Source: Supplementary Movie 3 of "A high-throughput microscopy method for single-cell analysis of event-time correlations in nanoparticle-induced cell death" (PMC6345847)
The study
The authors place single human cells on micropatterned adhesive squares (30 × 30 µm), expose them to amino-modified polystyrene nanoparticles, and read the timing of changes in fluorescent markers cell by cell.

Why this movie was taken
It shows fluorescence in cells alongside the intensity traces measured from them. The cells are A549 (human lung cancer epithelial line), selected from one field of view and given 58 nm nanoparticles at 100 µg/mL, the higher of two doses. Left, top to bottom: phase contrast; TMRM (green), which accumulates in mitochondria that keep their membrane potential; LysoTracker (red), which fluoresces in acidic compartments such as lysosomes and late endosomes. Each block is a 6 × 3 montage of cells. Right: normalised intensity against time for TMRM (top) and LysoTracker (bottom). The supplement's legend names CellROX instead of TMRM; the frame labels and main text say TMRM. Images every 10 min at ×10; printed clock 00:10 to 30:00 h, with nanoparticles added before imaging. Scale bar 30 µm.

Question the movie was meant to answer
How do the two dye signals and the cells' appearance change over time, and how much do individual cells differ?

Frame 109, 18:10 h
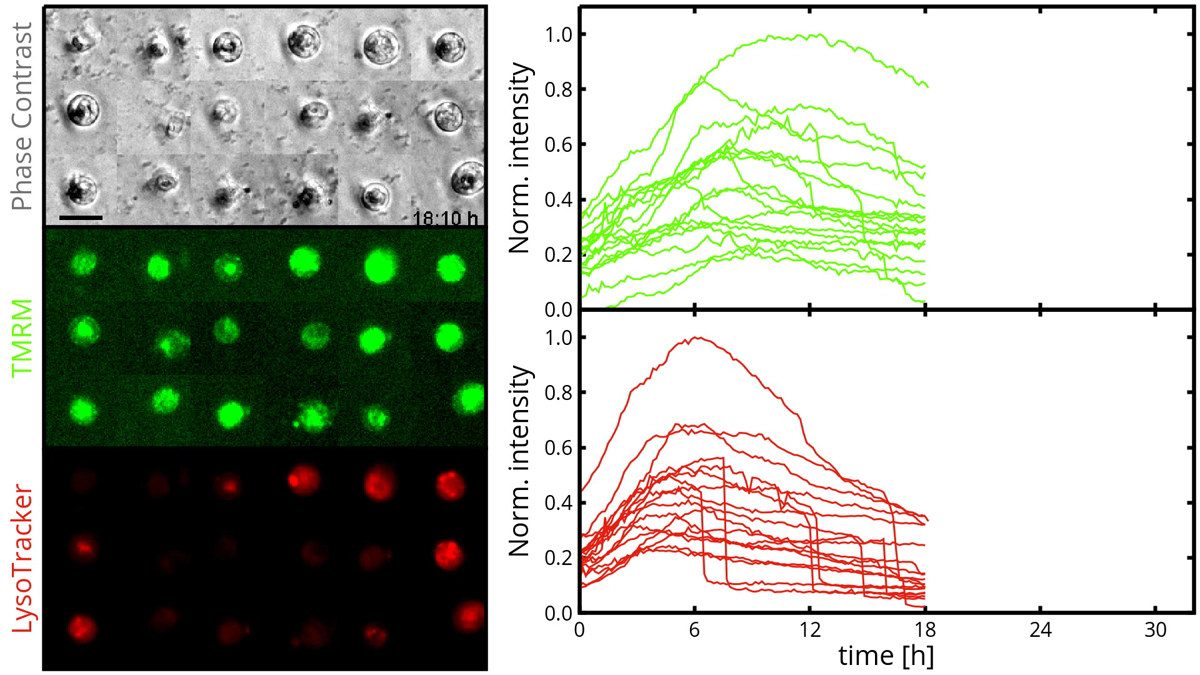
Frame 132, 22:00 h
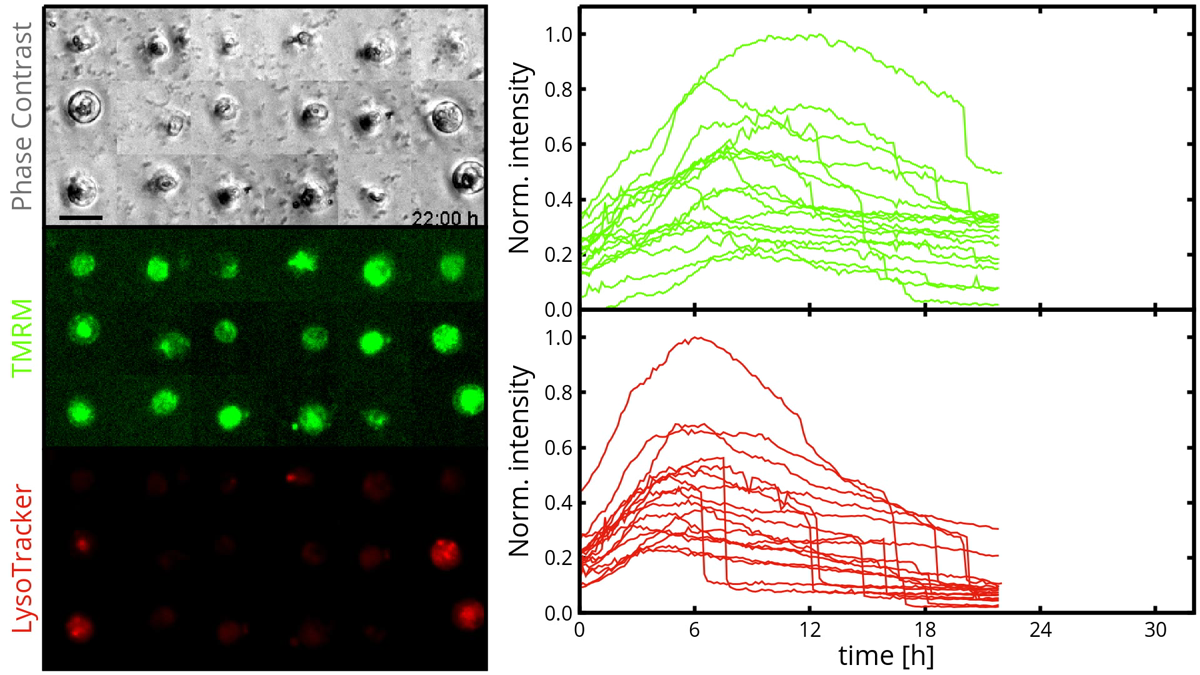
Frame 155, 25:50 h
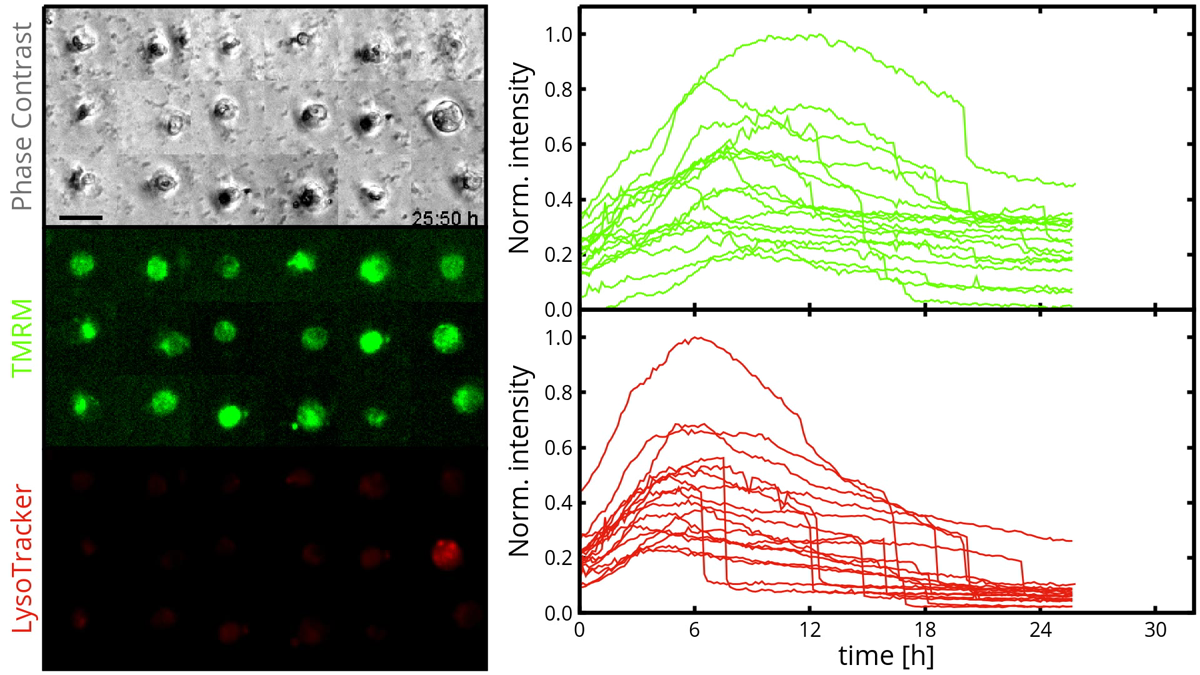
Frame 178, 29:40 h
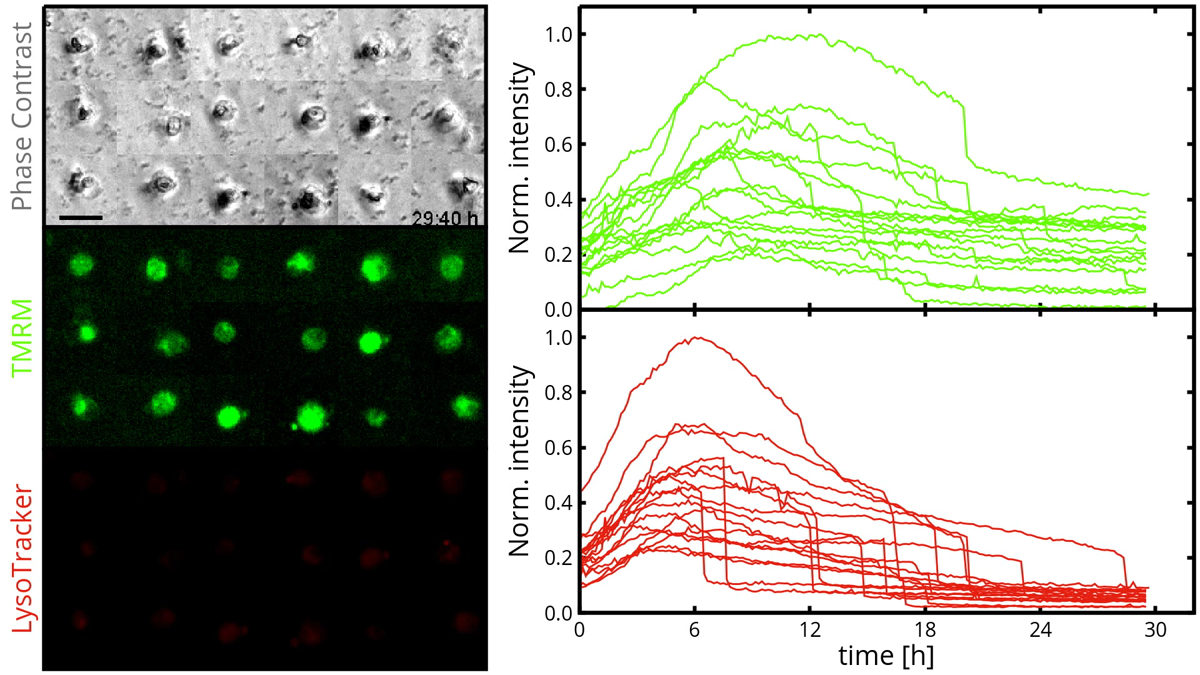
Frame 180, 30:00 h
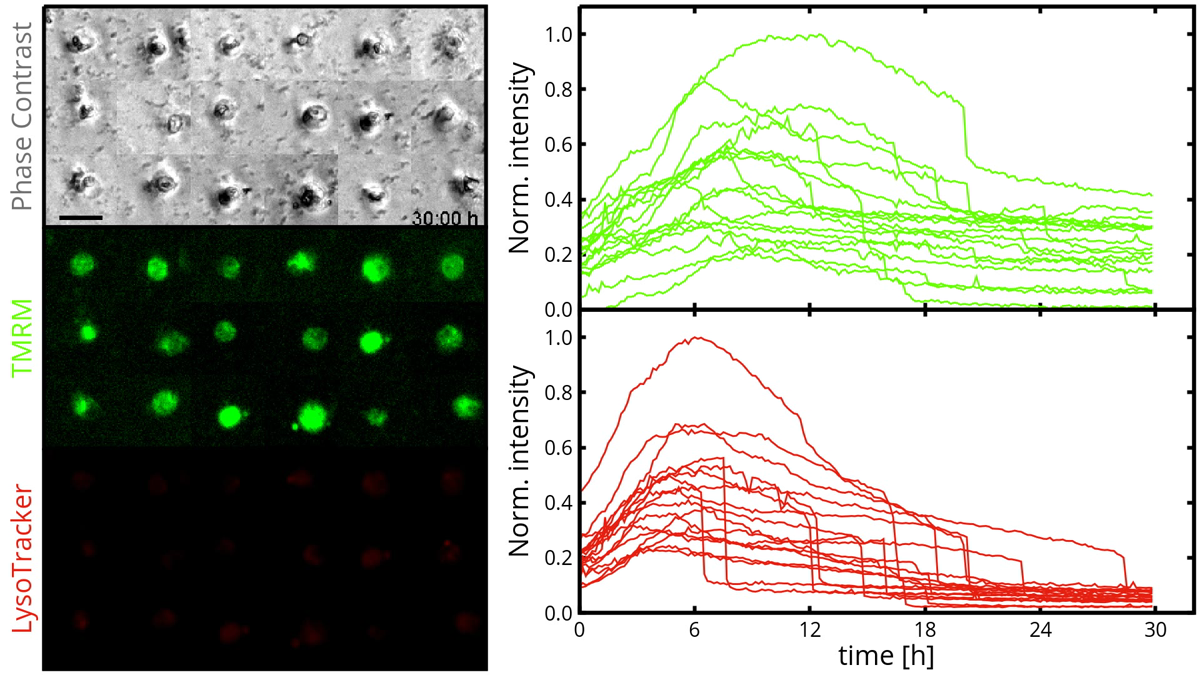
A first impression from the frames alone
TMRM holds or rises while LysoTracker shrinks to one spot, more than an hour before lysis. Seen: LysoTracker contracts to a small spot from about 21:00 h, while the cell keeps a sharp outline and TMRM holds or slightly rises. TMRM falls and contracts into an off-centre clump only at lysis near 24:30 h. This is the clearest separation of the two organelle failures. Inference: lysosomal acid loss may be followed by a brief mitochondrial hyperpolarisation, a rise in plasma-membrane potential, dye redistribution from lysosomes, or ROS if the dye is CellROX. Any of these would be an intermediate state rather than immediate mitochondrial collapse.

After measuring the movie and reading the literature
Green dye brightens after lysosome fading, before bursting
In one of 17 nanoparticle-treated lung cancer cells, the lysosome dye faded quickly about three hours before the cell burst, and over those hours the green "mitochondrial" dye climbed back to its earlier level; the cause is untested, and the paper's documents disagree about which green dye it was.

What cannot be tested comes first: which green dye this is, whether plasma-membrane potential changed, and whether lysosomes ruptured. The one general test available, whether LysoTracker loss before lysis predicts a green rise, is negative across 16 cells (rho -0.01). The claim is therefore about one cell of 17.

Most cells here lose LysoTracker and part of the green signal together, within a frame or two of visibly bursting. The cell at row 2, column 1 loses 52% of its LysoTracker in 1.5 h from 21:20 h, against at most 23% elsewhere before lysis. It stays round and sharply bounded until 24:20 h and bursts by 24:30 h.

Over those three hours green rises from 89 to 111 with noise of 1.6. The rise holds with four background choices and in the cell disk with none (123 to 134). It appears in the authors' plotted trace, and none of 493 windows in other cells matches it. Intact neighbours do not rise. The reader's observation is right, with two corrections. The red spot is older than 21 h and dims along with its halo. And green returns to its 11 h level (112, then 91, then 110) rather than reaching a new high, so 'hyperpolarisation' overstates it.

The cause is open. Frames and text say TMRM; the movie legend says CellROX. In Movie 2, where the dye is CellROX, the signal is higher after LysoTracker loss at 4 of 4 sites, so rising oxidation is a fair reading. But Movie 3's other cells do not do this, and the paper finds no relation between initial ROS rate and lysosomal event time. Red and green change almost together (21.0 and 21.3 h), which suits a photophysical effect, although the green gain does not map onto the red loss (r = -0.18). The cell widens 2-3%, so an optical contribution remains.

The order and delay are already the paper's main pathway (2.7 h at this dose; a check, Figs 4 and 6). Progressive lysosomal leak before death is known for these particles (PMC5936715). What remains new is the green recovery in between, in one cell; eight searches found no report of it. Mitochondrial repolarisation as its cause I put at 12%. The decisive check is to confirm the dye, then align the paper's 744 paired LMP/MOMP traces on LysoTracker loss.

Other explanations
1. TMRM with mitochondrial or plasma-membrane hyperpolarisation (about 20%). For: label; rise in rim; abrupt end. Against: 1 cell; level only returns to that of 11 h, so it may be repolarisation; no plasma-potential control; clump persists after lysis.
2. Dequenching, reduced energy transfer to LysoTracker Deep Red, or dye moving from lysosomes (about 20%). For: breakpoints 21.0 and 21.3 h nearly coincide. Against: green gain does not map onto red loss in unclipped pixels (r = -0.18); earlier slow red loss gave no rise; no relation across 16 cells.
3. Swelling, thickening, refocus (about 20%). For: phase outline 2-3% wider in diameter, weaker phase texture, cell about to burst. Against: swelling alone conserves integrated widefield signal; red falls meanwhile; neighbours do not rise. Partial contribution not excluded.
4. Display, background or montage artefact (about 5%): unsubtracted disk and authors' trace also rise.
5. Bleed-through of red into green: opposite signs, rejected.

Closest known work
Nearest opened: PMC6345847 (source): same cells, particles and dyes; reports lysosome-then-mitochondria order with about 3 h delay. What is left as new: only the green recovery between the two events, in one cell.
PMC5936715 (opened, passages): progressive lysosomal leak from amine-polystyrene with LysoTracker-negative, membrane-intact cells before death; mouse fibroblasts, flow cytometry; no TMRM in passages found.
PMC4169620 (opened, passages): amine-polystyrene, A549 among the lines, TMRM and LysoTracker at fixed times; TMRM falls; not single-cell order.
PMC6861930 (opened, passages): polystyrene in A549, more lysosomal permeability, TMRM unchanged at 24 h.
PMC5520905 (opened, passages): single-cell TMRM around permeabilisation; TMRM recovers in a cell after glucose addition; no lysosome marker.
PMC7956429 (not opened, abstract): lysosomal, not mitochondrial, hyperpolarisation.

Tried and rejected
Field-wide exposure or focus change: neighbours do not rise. Bleed-through: opposite signs. Background subtraction as sole cause: rise survives without it. A general link between LysoTracker loss and green rise: rejected, 16 cells. Repeats: row 2 column 5 and row 3 column 3 show small rises (2-8%) but are the same cell twice (r = 0.97, same debris). Row 3 column 2 rises before its 7.6 h lysis but is still in the loading phase and has no prior LysoTracker loss. Phase-ring fit unstable, replaced by an area measure. Automatic lysis timing failed for this cell; times set by hand in checks. The f 146 row of a check averages in the lysed frame and is not used. Trace shape as a test of dye identity: not decisive.

